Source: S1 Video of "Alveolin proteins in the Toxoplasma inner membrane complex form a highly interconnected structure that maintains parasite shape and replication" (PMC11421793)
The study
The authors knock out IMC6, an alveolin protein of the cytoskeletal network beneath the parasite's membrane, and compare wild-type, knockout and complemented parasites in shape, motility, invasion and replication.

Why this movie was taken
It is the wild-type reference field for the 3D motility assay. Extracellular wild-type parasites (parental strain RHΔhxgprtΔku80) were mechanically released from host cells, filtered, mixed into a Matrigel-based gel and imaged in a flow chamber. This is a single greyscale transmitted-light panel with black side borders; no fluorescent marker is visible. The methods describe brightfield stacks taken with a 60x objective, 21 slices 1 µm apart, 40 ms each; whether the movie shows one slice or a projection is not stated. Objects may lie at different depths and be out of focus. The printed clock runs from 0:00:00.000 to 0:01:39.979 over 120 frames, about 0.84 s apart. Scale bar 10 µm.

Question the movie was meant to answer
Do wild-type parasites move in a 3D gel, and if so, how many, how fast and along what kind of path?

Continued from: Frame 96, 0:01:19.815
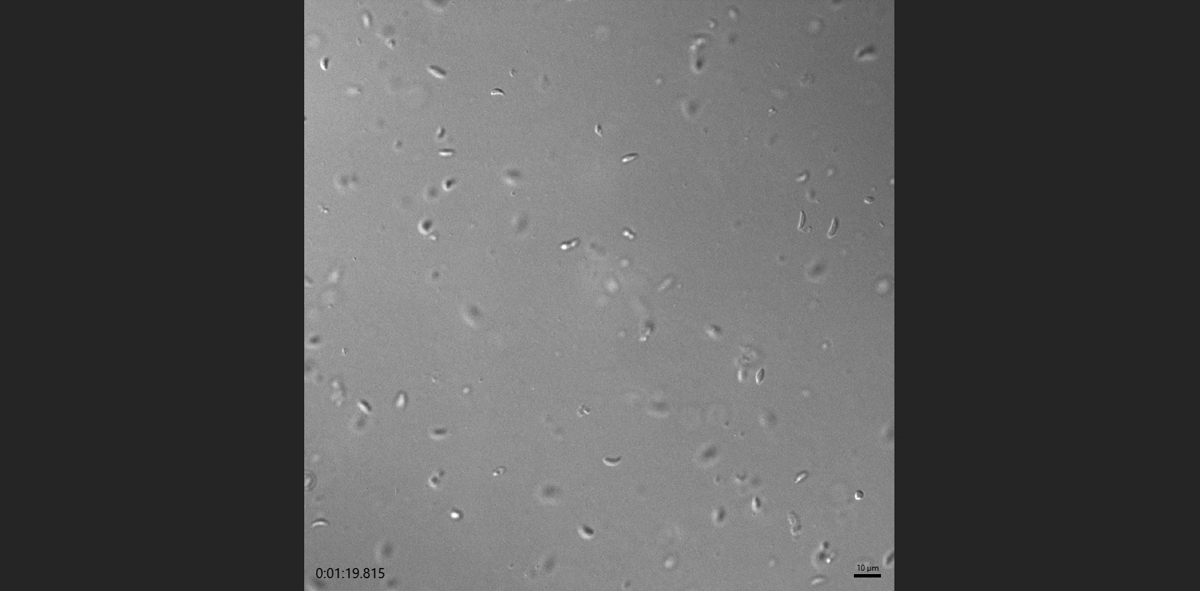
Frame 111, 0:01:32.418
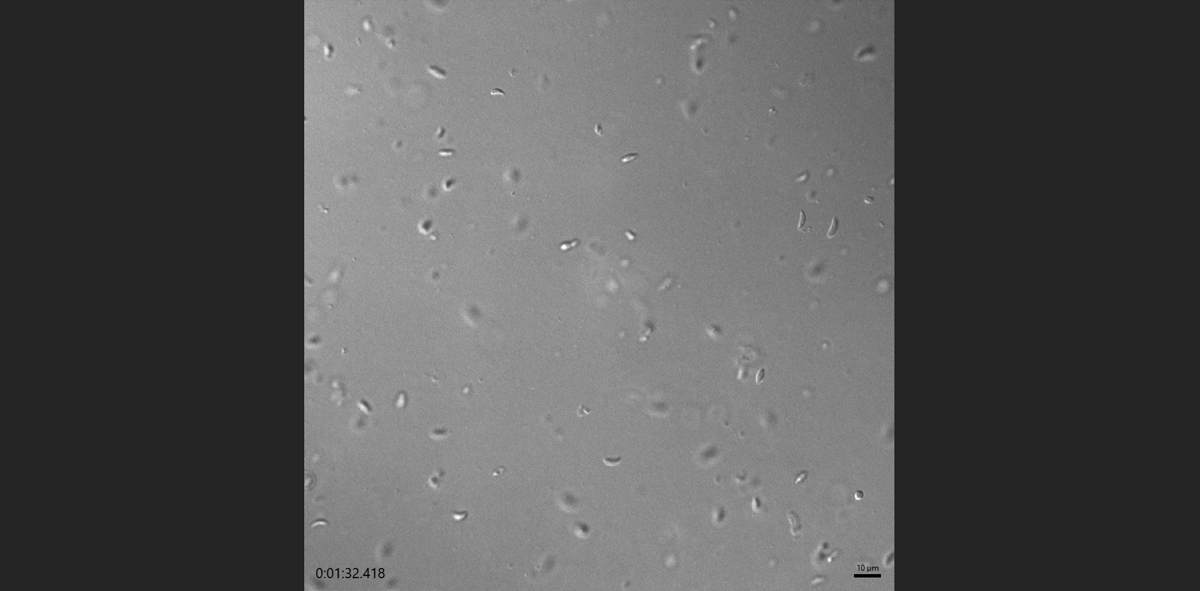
The lower left-centre runner sustains its gliding, picking up slightly after slowing. It covers 7-8 µm in 12.6 s (near 0.6 µm/s in plane), and its blurred body tilts again from horizontal to oblique. Renewed rocking with steady advance fits a curved body rolling as its motor pulls it along a corkscrew.

At the upper left edge, a crescent barely moves for several seconds, then glides 5-6 µm along its long axis, leaning one way and then back. The parasite that entered from the top edge advances about 2 µm more and stops. The bright compact parasite near the bottom opens into a crescent within about 6 s, with little travel, supporting the end-on reading. Below the runner, the former bottom-edge glider, nearly still since it stalled, turns more oblique, creeps about 2 µm and then shortens and starts to blur, probably tilting into depth as it resumes.

The cell left of centre that had swung nearly horizontal returns to steep almost in place, so it may be rocking rather than completing a turn. The central parasite that came into focus has largely stopped. Most others remain fixed, so only a few cells are moving at any one time.

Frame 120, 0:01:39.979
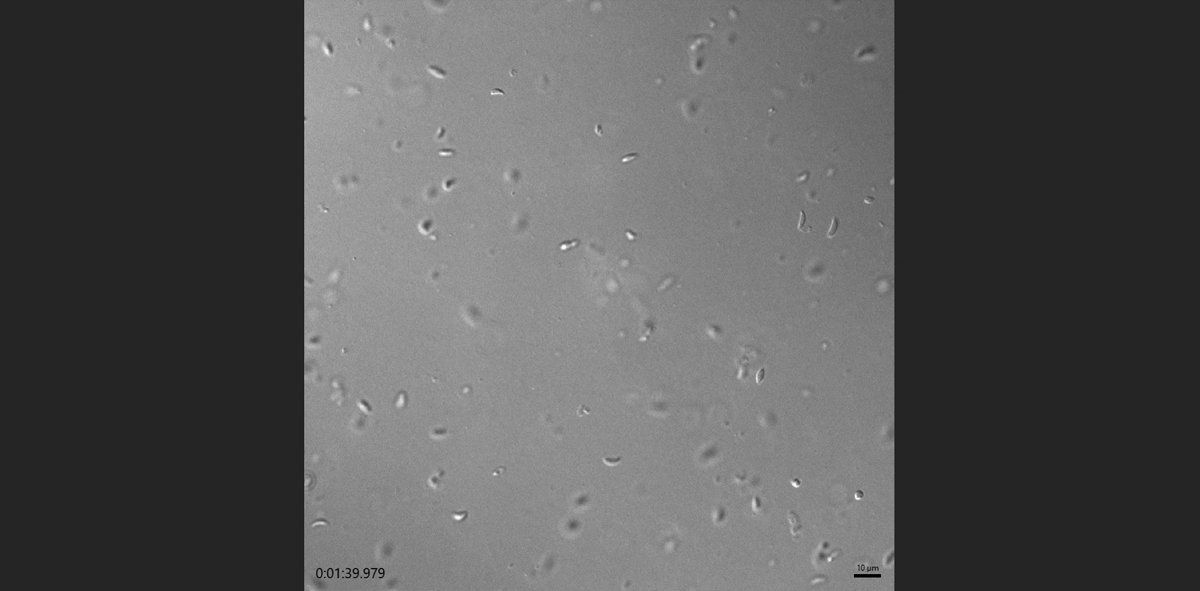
Several parasites are still gliding as the movie ends, so motility lasts throughout the assay. Near the bottom, two blurred parasites pass in opposite directions. The upper one, the long-running glider, advances 5-6 µm (0.7 µm/s in plane) and swings from one oblique tilt through horizontal to the other, again as a rolling, curved body would. The lower one, the former bottom-edge glider, has restarted after its long stall and covers about 4 µm. Both slow in the last 2 s. Two other blurred parasites set off as well, each covering about 5 µm: the early glider near the bottom edge, after nearly a minute with hardly any advance, and a faint one near the top edge.

Toward the lower right, a crescent becomes two-lobed within 2-3 s, then compact and bright by about 5 s, shifting about 3 µm. It is probably tipping end-on, perhaps turning into depth. The upper-left crescent changes from two-lobed to a smooth oblique profile almost in place, consistent with rolling.

Most others hold still, including the former central glider. At any moment gliders are a minority, moving intermittently at roughly 0.4-1.6 µm/s in plane, with one early peak near 2 µm/s. Recurring tilts and wavy paths support corkscrew gliding, but depth and handedness remain unmeasured.

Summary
A tachyzoite glides in a gel when myosin A, anchored to the inner membrane complex, drives actin and its coupled adhesins rearward against the matrix. That mechanism is known from other work; the movie shows only the resulting movement. Parasites at the left and lower right edges glide from the first seconds, the latter at first at nearly 2 µm/s in plane. One right of centre follows at about 1.6 µm/s (4-7 s), then stops by about 11 s and stays put. The large central crescent, idle at first, turns and glides through repeating profiles between about 13 and 42 s, travels some 15 µm, then creeps 5 µm more and stops by about 64 s. A bottom-edge crescent waits over 20 s, glides about 20 µm, stalls near 52 s and restarts at the end. From about 42 s, a lower left-centre crescent that had lain idle glides some 33 µm along a wavy path. Others start late, pivot, or blur and sharpen, probably moving in depth. Many well-formed crescents hold the same place and orientation from first to last frame. The gel therefore did not drift, and gliding was intermittent and individual.

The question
Partly answered. Wild-type parasites clearly move in the gel: compare 0:00, 0:42, 1:07 and 1:39 for the central cell, and 0:42 with 1:39 for the runner. About 20 of some 70 recognisable bodies moved more than 2 µm in plane, and about five more only tilted or changed focus; blur and debris make the total approximate. An earlier 3D study found about half of parasites displaced by more than 2 µm in 60 s, with mean and maximum speeds near 0.6 and 2 µm/s (PMC3906025). Here translating cells made about 0.4-1.6 µm/s in plane during active bouts, with one early peak near 2 µm/s. Paths bend and undulate: the runner's track crests twice, about 14 µm apart, with body tilt recurring in step, and the central cell's hook recurs after about 11 µm. These look like corkscrews seen in projection, but depth and handedness are unmeasured; that study found left-handed corkscrews. Twenty-one 40 ms slices match the 0.84 s interval, so the original stacks could supply depth. One wild-type field cannot show what IMC6 does.

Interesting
1. Idle and active parasites look alike. The runner waited about 40 s before a sustained run, and the bottom-edge crescent switched on, off and on again. Gliding may therefore depend on signalling state more than shape. The switching is clear, its cause unknown. Calcium is known to control microneme secretion and motility (PMC8683080); longer 3D tracking with a calcium reporter, with and without a calcium ionophore, would separate resting cells from incapable ones.

2. Two cells with different speeds show similar repeat distances in plane, about 11 µm (central) and 14 µm (runner), roughly one and a half to two body lengths. Cell curvature might set the helical pitch. Confidence is low: two cells, one or two repeats each, seen in projection. Measuring pitch against body curvature in 3D tracks, including IMC6-knockout and complemented cells, would test this.

3. Some parasites rotated with little in-plane advance, such as the cell left of centre that swung nearly horizontal and back to steep (67-92 s). It may be slipping on weak adhesions, travelling axially unseen, or rocking: back-and-forth pendulum gliding is described in Toxoplasma, and a model links it to actin recirculating rather than flowing rearward (PMC11631758). The reorientation is clear; its cause is not. 3D tracking would exclude axial travel, altering adhesin secretion or gel composition would test slipping, and slowing actin turnover should make rocking commoner if the model applies.

